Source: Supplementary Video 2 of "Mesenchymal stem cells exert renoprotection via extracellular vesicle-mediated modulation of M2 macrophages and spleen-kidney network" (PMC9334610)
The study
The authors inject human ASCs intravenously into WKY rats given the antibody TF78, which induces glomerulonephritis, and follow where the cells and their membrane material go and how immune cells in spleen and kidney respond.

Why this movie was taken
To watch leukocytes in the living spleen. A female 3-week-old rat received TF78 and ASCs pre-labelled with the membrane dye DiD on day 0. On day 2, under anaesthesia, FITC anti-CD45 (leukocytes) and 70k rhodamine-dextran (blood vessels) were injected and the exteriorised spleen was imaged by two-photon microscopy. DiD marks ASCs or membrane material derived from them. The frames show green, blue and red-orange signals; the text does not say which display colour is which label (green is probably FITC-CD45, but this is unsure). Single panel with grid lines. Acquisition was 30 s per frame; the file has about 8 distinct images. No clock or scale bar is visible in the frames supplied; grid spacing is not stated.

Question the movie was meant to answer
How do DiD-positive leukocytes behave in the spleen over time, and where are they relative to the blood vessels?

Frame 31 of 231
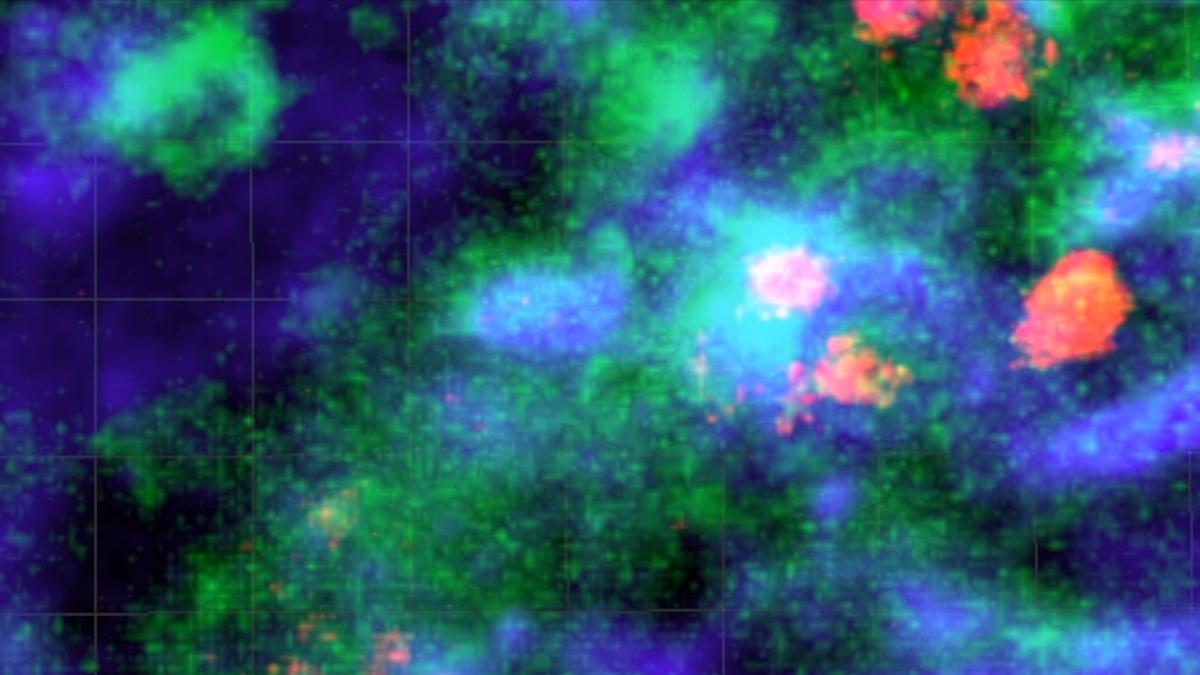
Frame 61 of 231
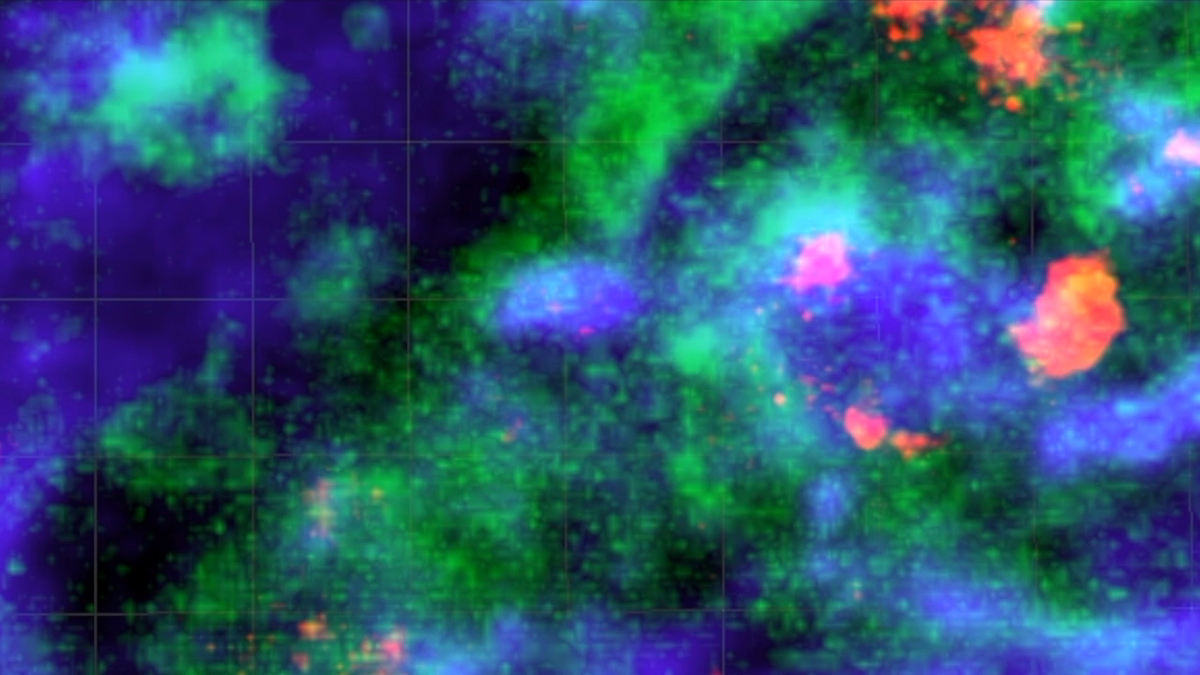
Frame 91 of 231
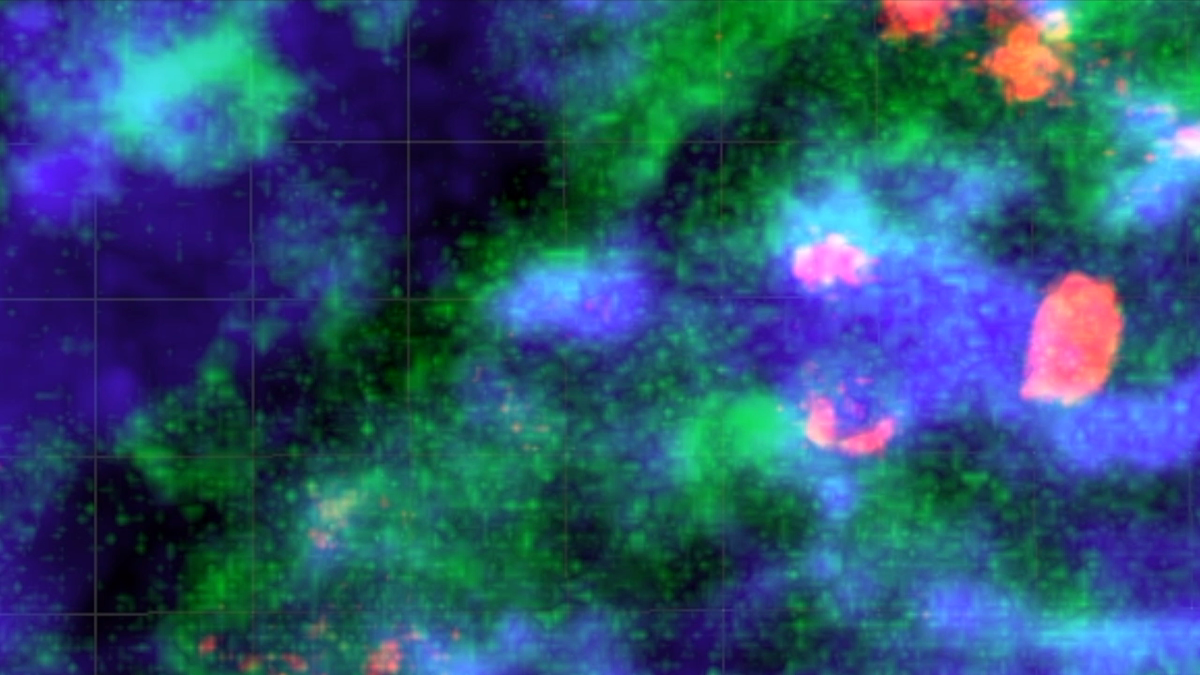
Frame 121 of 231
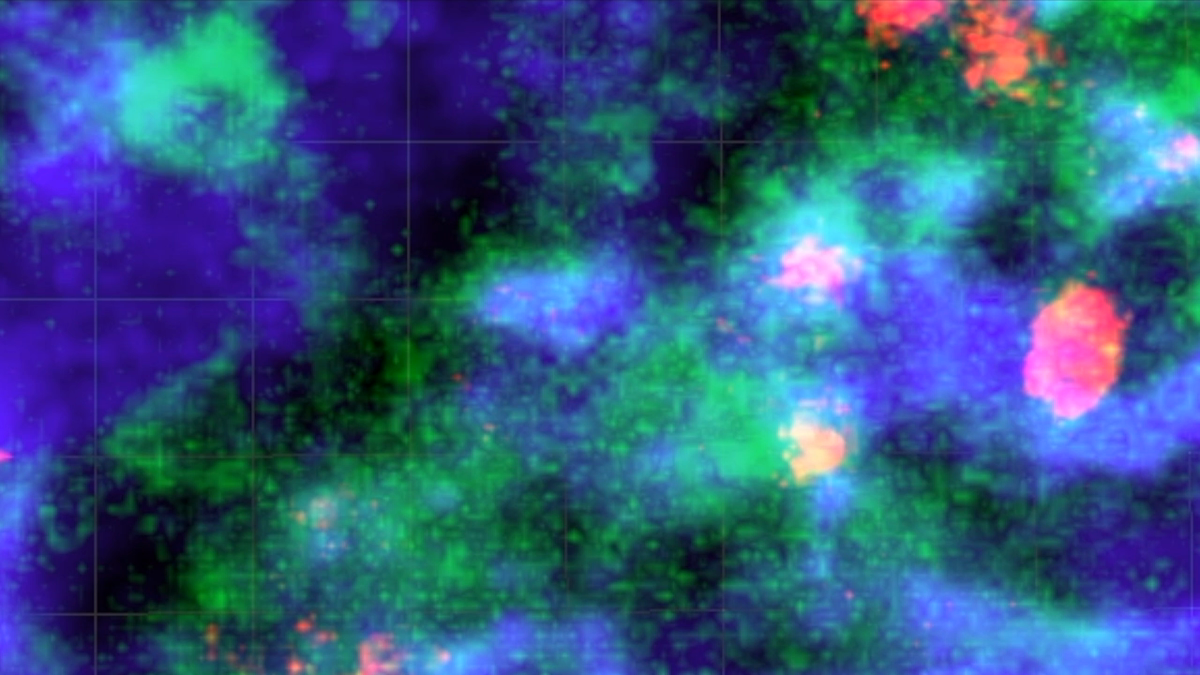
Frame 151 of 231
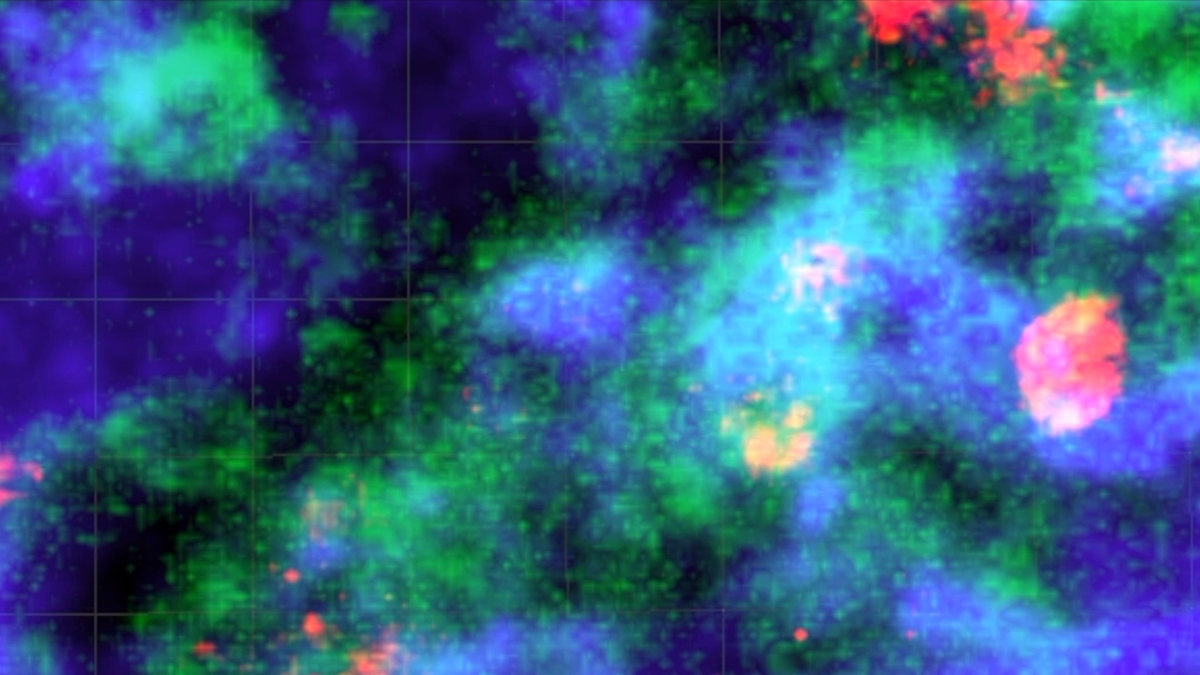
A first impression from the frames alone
Possible capture sequence: cup of DiD cargo, contact with a leukocyte, compaction, then DiD inside the CD45-rich area. Frames: the CD45-poor DiD material forms a cup at 91 as a rounded CD45-rich, DiD-poor cell appears against it. At 121 the DiD is compact and strongly CD45-overlapping, and at 151 it is lobed and deeper in the CD45-rich area. Inference: this order fits engulfment or transfer of ASC membrane between two cells, or one phagocyte gathering its own cargo. The cluster also overlapped CD45 at frame 1, so the overlap is reversible and may only reflect passing or stacked cells.

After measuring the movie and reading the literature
Stem-cell dye clump meets leukocyte; capture unproven
In one rat spleen movie, a small moving clump of stem-cell dye comes up against a leukocyte-stained body and overlaps it for two images, but it had overlapped such stain before and seems to lose it afterwards, so capture is not shown.

The tests that would decide capture cannot be run: the file has no optical sections, no donor or recipient outlines and no lysosome marker, and holds only eight distinct images. The claim rests on one clump in one movie over four time points.

What is seen is largely as described. A DiD streak becomes a cup at frame 91 beside a rounded CD45-bright body, compacts at 121 and is lobed at 151. The CD45 body hardly moves while DiD moves toward it. After removing red bleed, CD45 under the clump is 176, 112, 69, 93, 169, 170 and 94 from frame 1 to 181. The rise at 121 is real. But there is no further gain at 151, overlap was as strong at frame 1, and it is gone at 181. That last point carries a caveat: the 181 streak is 189 px away after steps of 34-68 px, so its identity is inferred.

The rise is not specific enough to mean capture. A neighbouring DiD clump gains 31 and DiD-free central tissue 23, against 76 here. So about a third is shared, and a local part remains, contrary to my first reading that the change was mostly regional. After local correction, 9% of nearby placements rise as much; uncorrected, 13% do, and 41% show as large a change at some step. DiD does not jump at contact; it rises gradually. On the other side, the raw DiD-CD45 correlation is highest at 121 and 151, which supports real overlap.

The simplest reading, about 60%, is a motile DiD-laden object that reaches, overlaps and leaves a CD45-rich body. That one leukocyte carries the cargo is inferred; its CD45-poor look at 61-91 counts against it. Capture gets about 12%.

The source paper already shows this clump. Fig. 7g, the only figure of this experiment, marks it with arrowheads in images matching about frames 1, 91, 151 and 181 and reads it as a DiD+ leukocyte moving into the bloodstream. It claims capture only in vitro, and Video 1 shows one such event. A reviewer raised the transfer-versus-phagocytosis ambiguity.

The nearest opened paper, PMC3625565, already showed granulocytes engulfing and carrying infused human MSC fragments in living mouse marrow. Only the spleen setting would be new, and this movie does not establish it.

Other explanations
1. Capture by, or transfer to, the CD45-rich leukocyte: about 12%. For: real convergence and local CD45 rise at 121. Against: overlap at frame 1, no further gain at 151, none at 181; no donor outline; summed DiD rises gradually, without a step at contact. Needed tests (optical sections, donor and recipient outlines, DiD in the recipient after separation, lysosome marker) cannot be run on this file.
2. One phagocyte gathering its own cargo: about 20%. For: puncta coalesce and disperse repeatedly. Against: no cell outline; CD45-poor at 61-91.
3. Focus or depth change as main cause: about 8%, larger as a contributor. For: shared dip and recovery (lower-upper r = 0.84, permutation p = 0.03; lower-central r = 0.84, p = 0.02; n = 6 time points, which are not independent). Against: the lower rise is larger than shared; with frame 181 included the lower-upper r falls to 0.57; the right DiD body keeps 1.86-2.12 million summed units.
Separate question, not part of the sum: the 181 streak is a different object, about 25%. For: 189 px step. Against: the authors' arrowhead links them.
Red bleed alone: rejected, the rise persists after subtraction.

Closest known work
PMC3625565 (opened) is nearest in kind: intravital two-photon imaging of infused human MSCs in mouse marrow; over 40 min a dying MSC fragments and LysM+ granulocytes engulf and carry the pieces. Same proposed event; differs in organ, species and a cell-filling GFP marker. What would be left as new is only the spleen setting, which this movie does not establish.
PMC9334610 (source, opened): same clump in Fig. 7g, read as a DiD+ leukocyte entering blood.
PMC6763726 (opened): monocytes phagocytose complement-opsonised MSCs; warns that the membrane dye PKH26 can enter other cells.
PMC10433682 (opened): MSC membrane dye inside human monocytes, z-stacks, in vitro.
PMC9512818 (opened): macrophage efferocytosis of labelled MSCs in septic mice, few in spleen; passages read show no live capture.
PMC10671110 (opened by keyword): no match.
PMC5699187 (not opened): confounders of lipophilic dyes.

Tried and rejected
Whole-field drift: the top-left region correlates 0.92-0.98 between images, though the centre is less stable (0.52-0.83). Purely regional CD45 change, my first reading: rejected as full cause, since the clump's rise is two to three times the shared one. Fine-scale DiD-CD45 correlation as proof of shared structure: rejected, 0.17-0.40 in all DiD bodies tested; raw correlation was nevertheless highest in this clump at 121 and 151 (0.48, 0.56), which favours real overlap. DiD bleed as sole cause: rejected. Step gain of DiD at contact: not found. CD45 gain as diagnostic of capture: rejected, the right-hand DiD body also gains (73 to 126, frames 121-211). Automated red measurement of Video 1 covered only its early frames; replaced by viewing.

